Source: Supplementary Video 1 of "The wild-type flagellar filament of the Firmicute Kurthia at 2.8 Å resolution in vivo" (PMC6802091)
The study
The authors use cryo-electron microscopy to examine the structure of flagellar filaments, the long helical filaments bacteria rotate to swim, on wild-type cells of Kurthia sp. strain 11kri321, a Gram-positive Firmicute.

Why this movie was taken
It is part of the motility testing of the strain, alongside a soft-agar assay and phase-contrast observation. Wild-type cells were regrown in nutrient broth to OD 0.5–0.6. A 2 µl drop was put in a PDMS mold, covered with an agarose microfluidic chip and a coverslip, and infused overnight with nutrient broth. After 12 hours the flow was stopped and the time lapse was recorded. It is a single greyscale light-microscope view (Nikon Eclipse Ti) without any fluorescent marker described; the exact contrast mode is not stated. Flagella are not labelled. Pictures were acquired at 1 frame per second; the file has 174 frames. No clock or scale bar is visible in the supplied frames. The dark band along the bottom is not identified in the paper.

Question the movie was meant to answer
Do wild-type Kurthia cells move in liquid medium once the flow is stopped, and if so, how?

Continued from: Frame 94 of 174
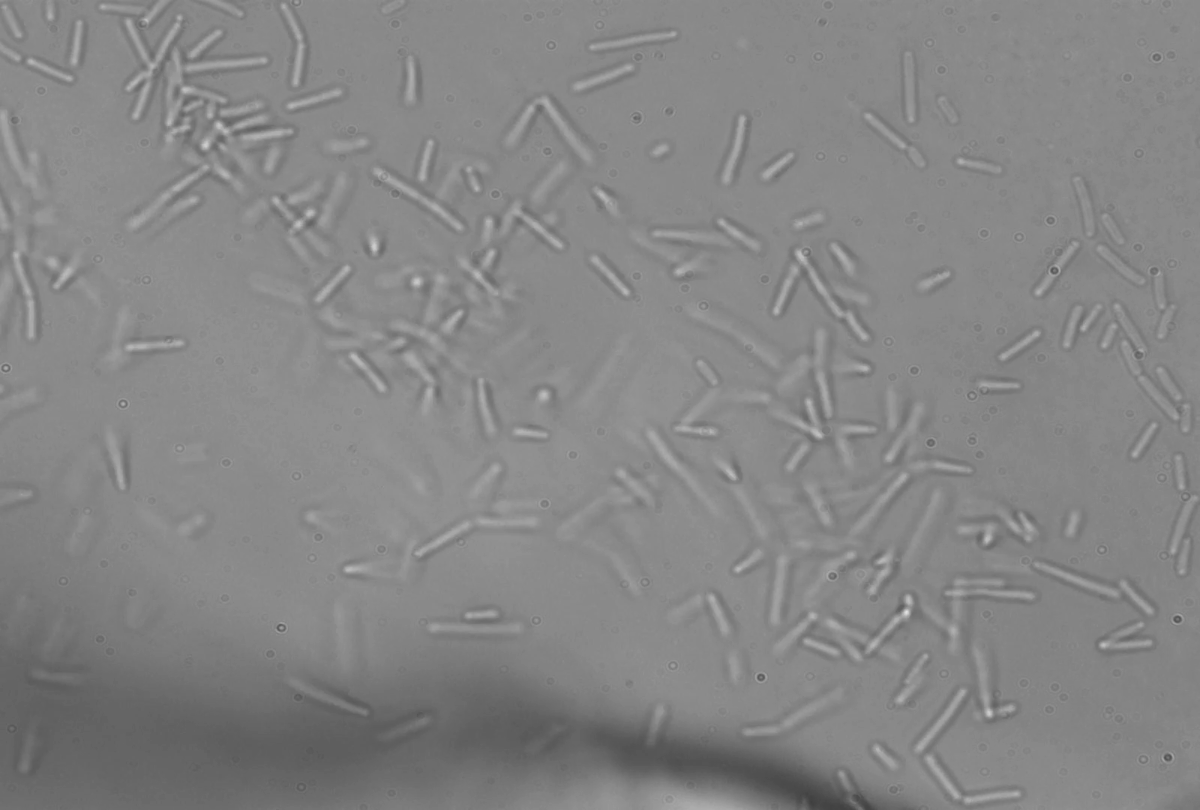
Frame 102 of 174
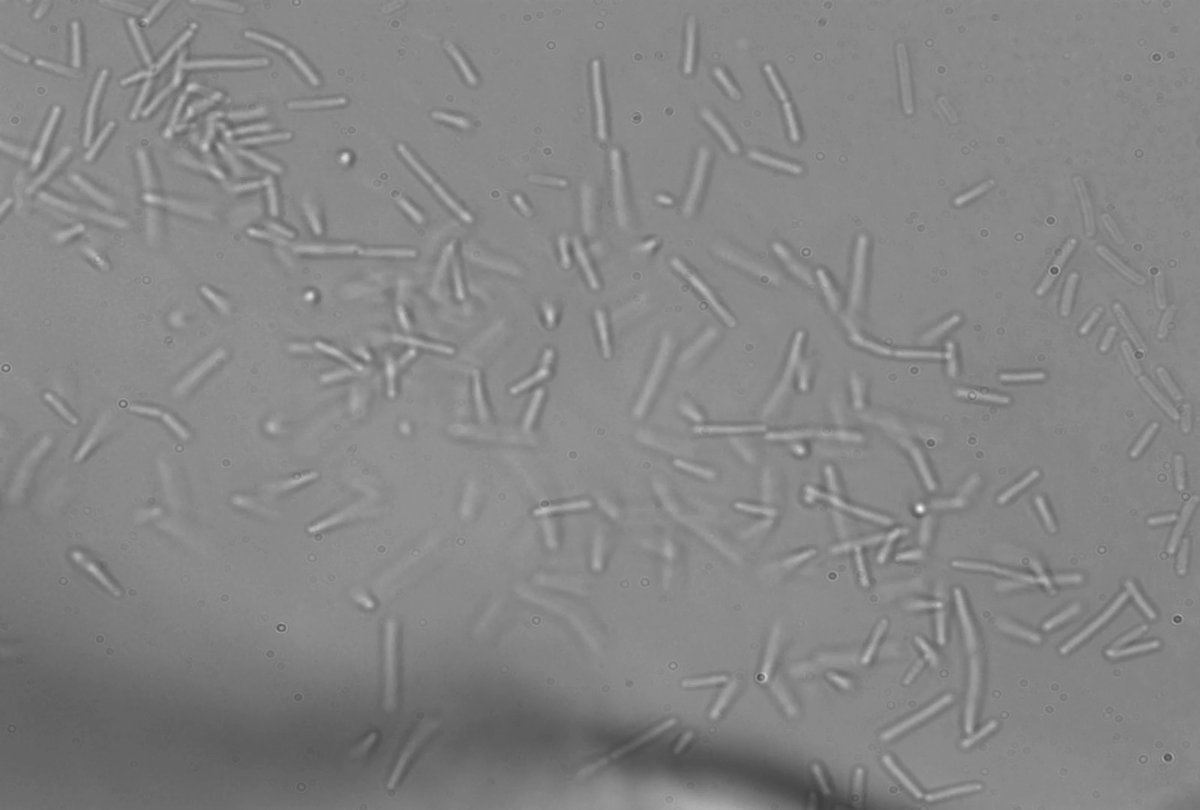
Kurthia chains held near surfaces are still being turned and now also shifted, so their attachments look less firm than anchors. The two-cell chain near the pale rods makes a wider sweep than its usual rocking: its longer cell falls to flat, pauses for about two seconds, then continues to the opposite slant, roughly 65° in all, while the shorter cell barely moves. The pause does not suit a steadily rotating tether; intermittent pushes or Brownian swinging about a free hinge would both fit.

The open V beside the dark band shifts more than half a cell length with its angle almost unchanged, so it moves as a stiff unit, while the longer rod at its end pivots against it. Near the central tangle, two touching rods do the reverse of the V: their angle appears to close from about 90° to nearly side by side, mostly within two seconds, and stays narrow. If they are sisters, division joints differ greatly in flexibility.

One rod below that tangle and the pale rods hardly move, while free cells keep relocating without common drift.

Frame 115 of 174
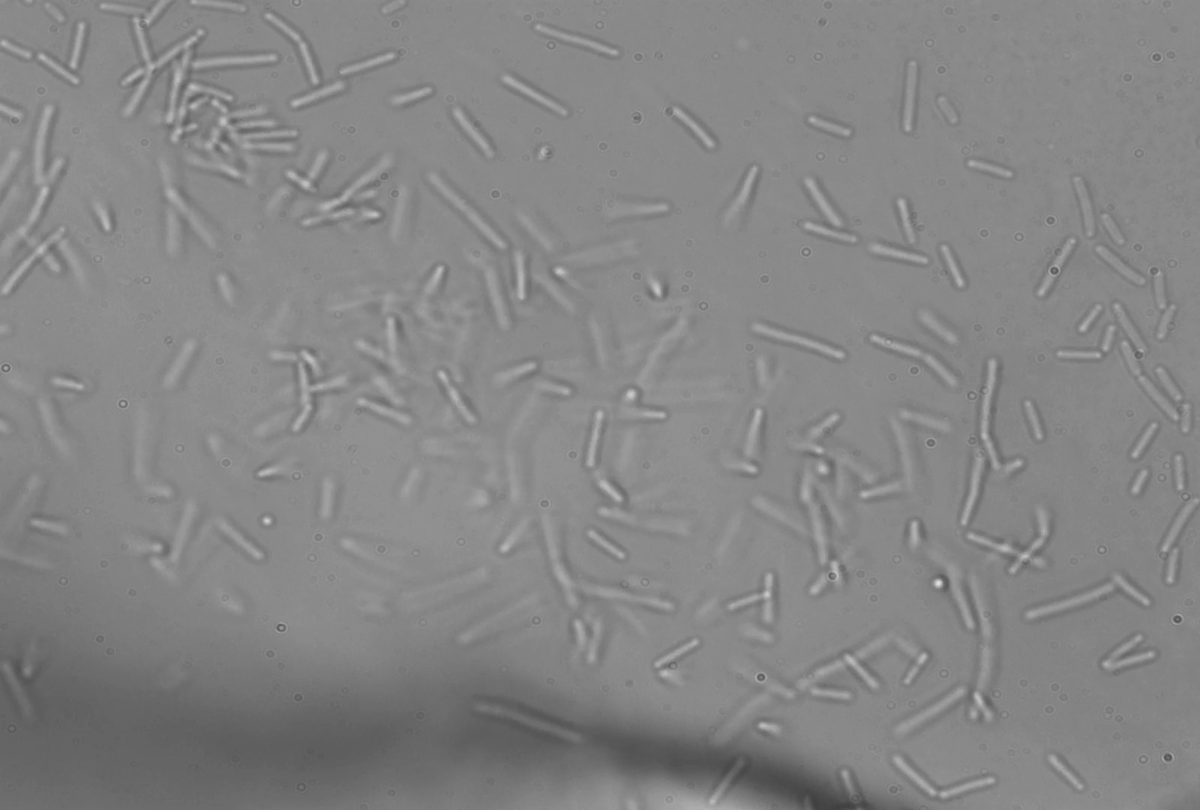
Kurthia chains in the open liquid meet end to end and part again, so what looks like one long chain can be a temporary contact. Between the central tangle and the pale rods, a two-cell chain and a longer rod touch in a shallow V, separate for about four seconds, touch again in a steep, kinked line, and finally part while another rod comes up against the lower one. The contact is therefore loose and reversible, whereas the two-cell chain itself stays joined and only flexes slightly at its division site.

A lone rod near the upper edge of the pale group tilts slightly, then swings back upright within a few seconds, suggesting a compliant hold. Most pale rods stay fixed, but at least one is missing and another now lies among them, so that zone also exchanges members.

A knot of three to five rods beside the upper tangle stays through the whole interval while its rods keep changing tilt, probably a loosely attached cluster. The V beside the dark band keeps its angle as the longer rod at its end pivots, and free cells still relocate without common drift.

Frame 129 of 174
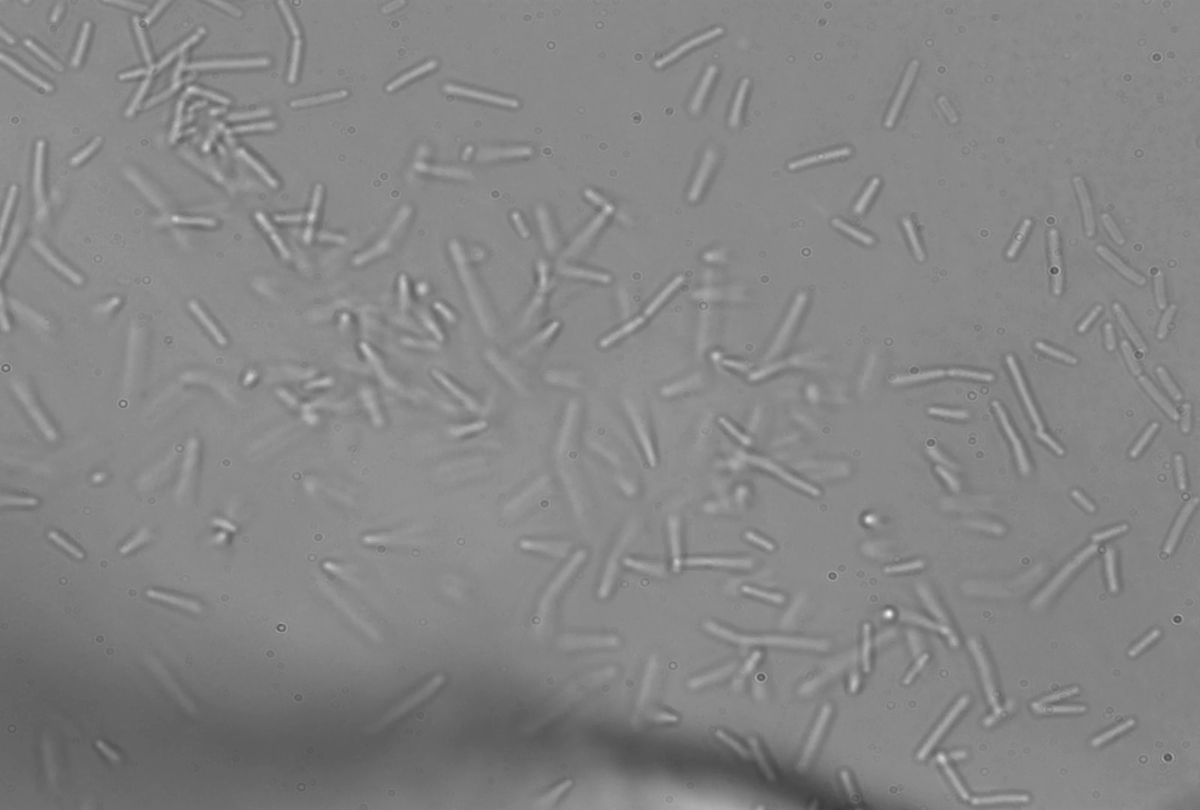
Loosely held Kurthia cells can come free, and one pale-zone rod does so. It had lain against a longer pale rod; now it slips off that rod's end within about three seconds, then drifts and turns over the following seconds with no steady heading, as a released cell could by diffusion. That rod was evidently stuck rather than a permanent part of the surface.

The small V-shaped pair also leaves: after about four quiet seconds it creeps away from the pale rods in uneven steps, about one and a half cell lengths in all, keeping its narrow angle, which strengthens the case for joined sisters on a weak hold. Late in the interval the open V by the dark band shifts the opposite way and turns, with its angle almost intact, and the two-cell chain's longer cell steepens sharply and partly relaxes. These differing directions, with the remaining pale rods fixed, argue against a flow pulse or stage shift; Brownian forces, contacts or flagellar thrust remain.

A long chain between these groups probably pivots about its lower end, which stays close to one place while the rest bends and swings. One rod in the central tangle hardly moves, while free cells keep relocating without common drift.

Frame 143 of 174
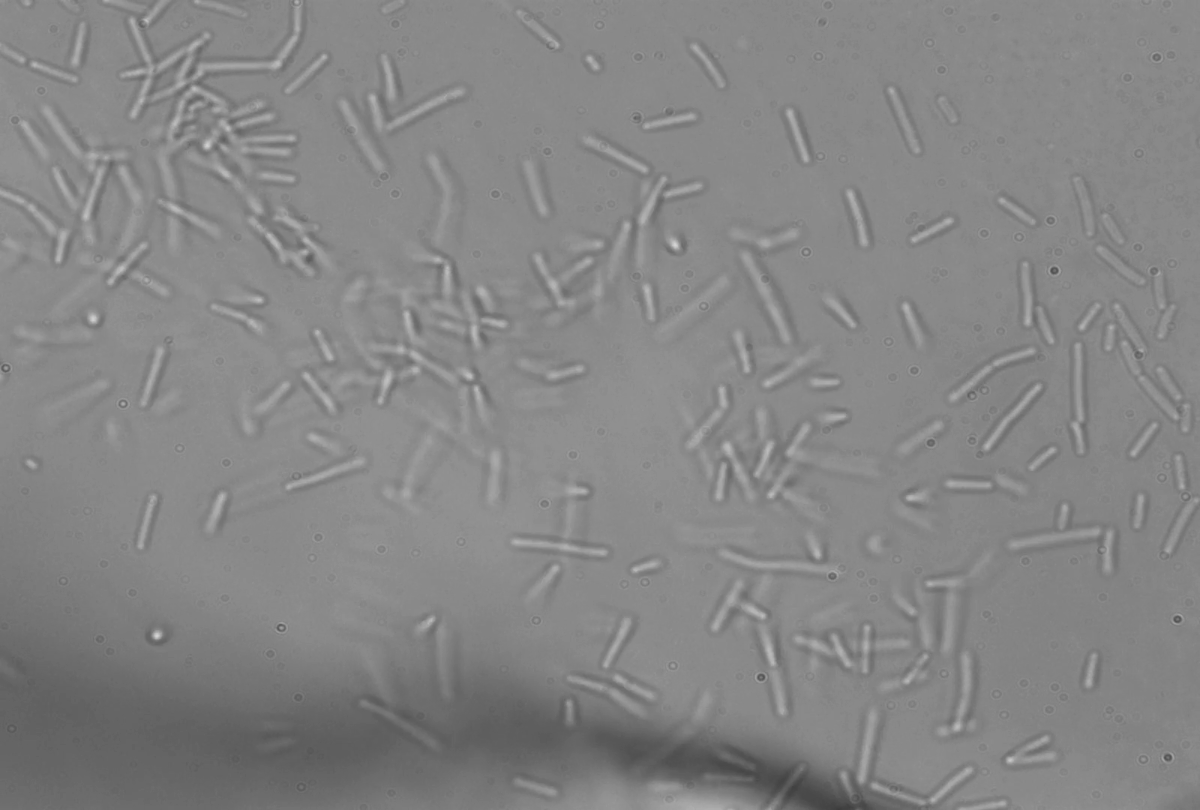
Held Kurthia chains move independently of one another, so residual flow is not the cause, and each gives way at its most flexible point. The two-cell chain near the pale rods drops its longer cell from about 45° to only slightly slanted within a second, rebounds, and settles near flat some nine seconds in; it then rocks about 20° to either side while the shorter cell remains steep. Repeated reversals like this suit a free hinge shaken by Brownian forces or neighbours, with or without flagella. The small V-shaped pair drifts a little less than a cell length toward the dark band and slows.

The open V beside the band ends turned about 40° with its angle kept, supporting a stiff joint, while the longer rod at its end swings more freely. Next to it, the long chain bows into an arch for several seconds and later stands straighter, its lower end, where short rods cluster, shifting little. That supports a pivot there and flexible links above.

More rods now lie beside the upper tangle's flank, some of them parallel, consistent with continued recruitment. The pale rods hold still, while free cells keep relocating without common drift.

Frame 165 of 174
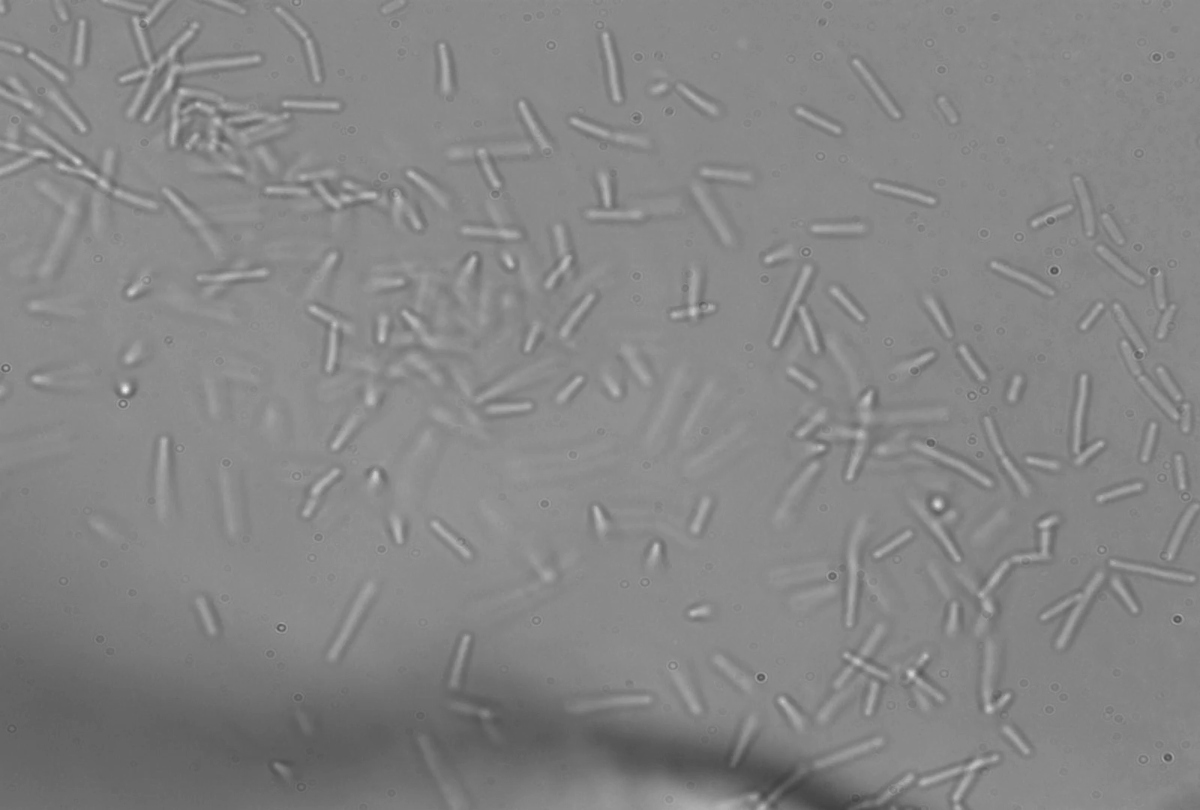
Kurthia cells anchored in the upper tangle can carry attached neighbours with them. A clump of three or four rods on the tangle's flank stays together and swings about 25° around it at a nearly constant distance, its rods going from oblique to nearly flat, mostly in the last ten seconds or so. A flexible chain probably links it to the tangle. The parallel rods that lined this flank are mostly gone from view; they left or tilted out of focus.

Near the pale rods, the two-cell chain's longer cell twice swings almost upright on its lower side, falls back each time, then ends about 50° steeper than it began, so it is driven both ways rather than by a steady rotating tether. The small V-shaped pair wanders on, passes the foot of the long chain and by the end lies against another short rod, still joined. The open V's inner cell turns nearly upright as its outer limb leaves view, while the longer rod lies across its end.

A long rod arrives in the last few seconds and lodges between the two-cell chain and a pale rod. The core pale rods barely move and free cells still relocate without common drift nearly three minutes into the recording.

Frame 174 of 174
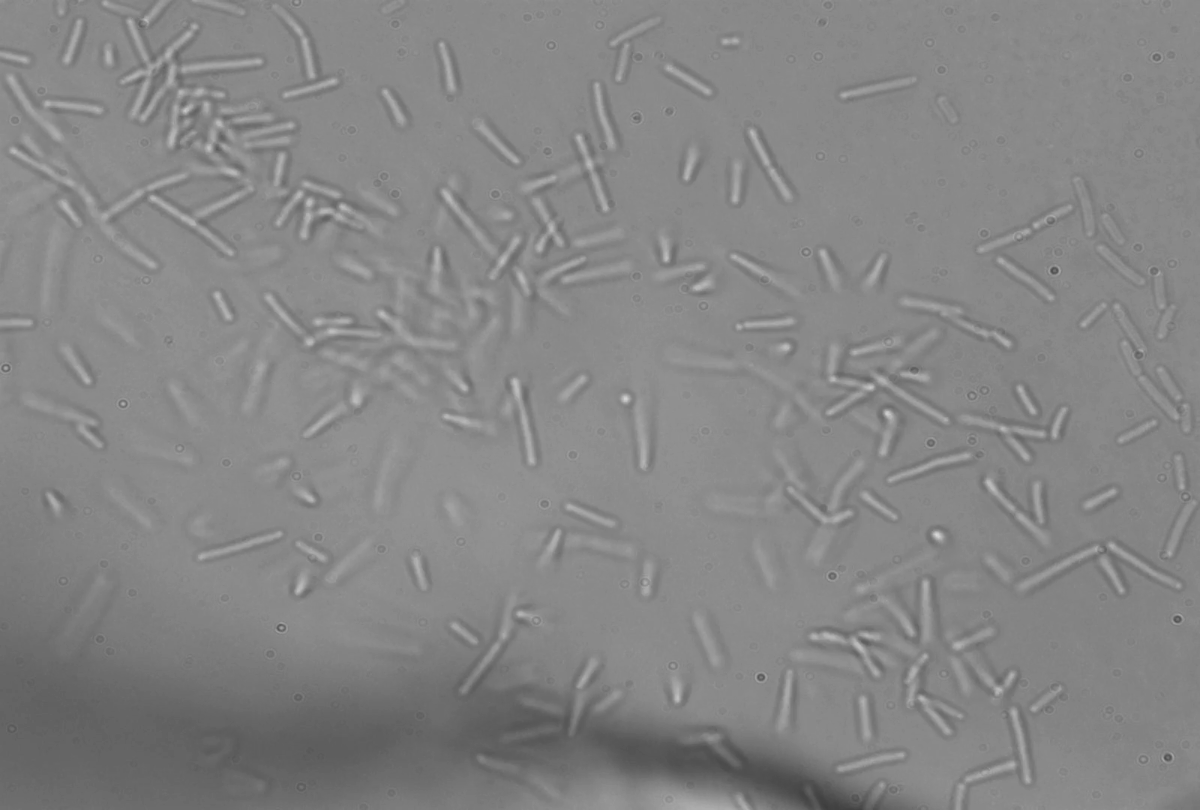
Wild-type Kurthia cells are still mobile as the recording ends: over these nine seconds free rods keep changing place, without common drift or obvious slowing. Stopped flow therefore does not still them. Yet where single rods can be followed they stay within a few body lengths and keep turning, so their steps look like a random walk and do not by themselves show flagellar propulsion.

The clump linked to the upper tangle stays close to its last position, but its rods splay from nearly flat to mixed angles, so its members probably pivot independently. Parallel rods line the tangle's flank sharply again, as cells moving in and out of focus would.

Near the pale rods, the two-cell chain's longer cell flattens by roughly 35°, mostly late. The long rod lodged beside it stays, one end by the chain's joint and the other at a stationary rod, a reminder that cells meeting end to end need not be sisters. One pale-zone rod, which had lain at the same angle for most of the recording, swings by some 50° and shifts, so its hold is loosening. The other core pale rods remain fixed, so mobile and surface-held cells coexist to the end.

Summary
Kurthia rods often stay joined after division, so single cells, pairs and bent chains share a layer of liquid. In flagellated bacteria generally, ion-driven motors turn helical filaments that push the cell; here only the cell bodies report on this.

Throughout the 173 seconds, free rods kept changing place without common drift or obvious slowing. Where they could be followed, in the sparsest liquid, they stepped about 0.4 body length per second (root mean square), with little tendency to keep direction. Other cells were held. Most pale rods and the core of the upper tangle stayed put, but one pale-zone rod slipped free at about 118 s and another began to swing late.

Loosely held chains turned in place. One beside the upper tangle swept about 60° one way by 59 s, then about 90° back by 67 s. The two-cell chain near the pale rods swung to and fro through about 170° in all, its steps tending to reverse. A small V-shaped pair crept away from the pale rods from about 118 s and ended, still joined, against another rod. Brownian forces, contacts or flagella could drive these movements.

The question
Not settled. Cells keep moving after the flow stops, and residual flow is unlikely because they share no direction while pale rods stay fixed and held chains turn differently. But the traceable rods' displacement grows roughly with the square root of time and is hardly larger along the body than across it, which is a random walk rather than runs. Passive Salmonella rods diffuse at 0.3–0.6 µm²/s (PMC13693235), over a micrometre per second, and without a scale bar Brownian motion cannot be excluded here.

Swimming is not excluded either. Many rods have no match in the next frame, through swimming, blurring or leaving focus, and frequent reorientation would hide runs at one frame per second. Flagella are invisible, so speed, runs, tumbles and reversals cannot be judged. Faster imaging with a scale, and a flagellum-deficient or motor-blocked control, would decide it.

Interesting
1. Division joints seem to differ in stiffness, even within one apparent chain. The open V beside the dark band kept an angle of about 122° (frames 1–153) while turning through some 75°, whereas a longer rod at its end folded and straightened freely. This could reflect different stages of septum cleavage. Confidence is moderate: gaps sometimes open at that end, and elsewhere two chains met end to end and parted (frames 102–115). Membrane and cell-wall dyes with faster imaging would test it.

2. Most pale rods never moved. They may be pressed against a surface, non-flagellated or dead. Their faintness is partly focus, because they sharpened in the first 18 s while tangle rods did not, and at least one cell worked loose, so sticking is reversible for some. Viability and membrane-potential dyes, flagellar staining and focal stacks would separate these possibilities.

3. Tangles kept anchored cores while outer rods changed, perhaps an early, reversible stage of aggregation. Attached knots of rods persisted beside the upper tangle and swung about it. Exchange is fairly certain, adhesion less so, because tilting out of focus can mimic departure. Tracking sparsely labelled cells in three dimensions, with and without flagella, would show residence times and whether flagella help cells join.

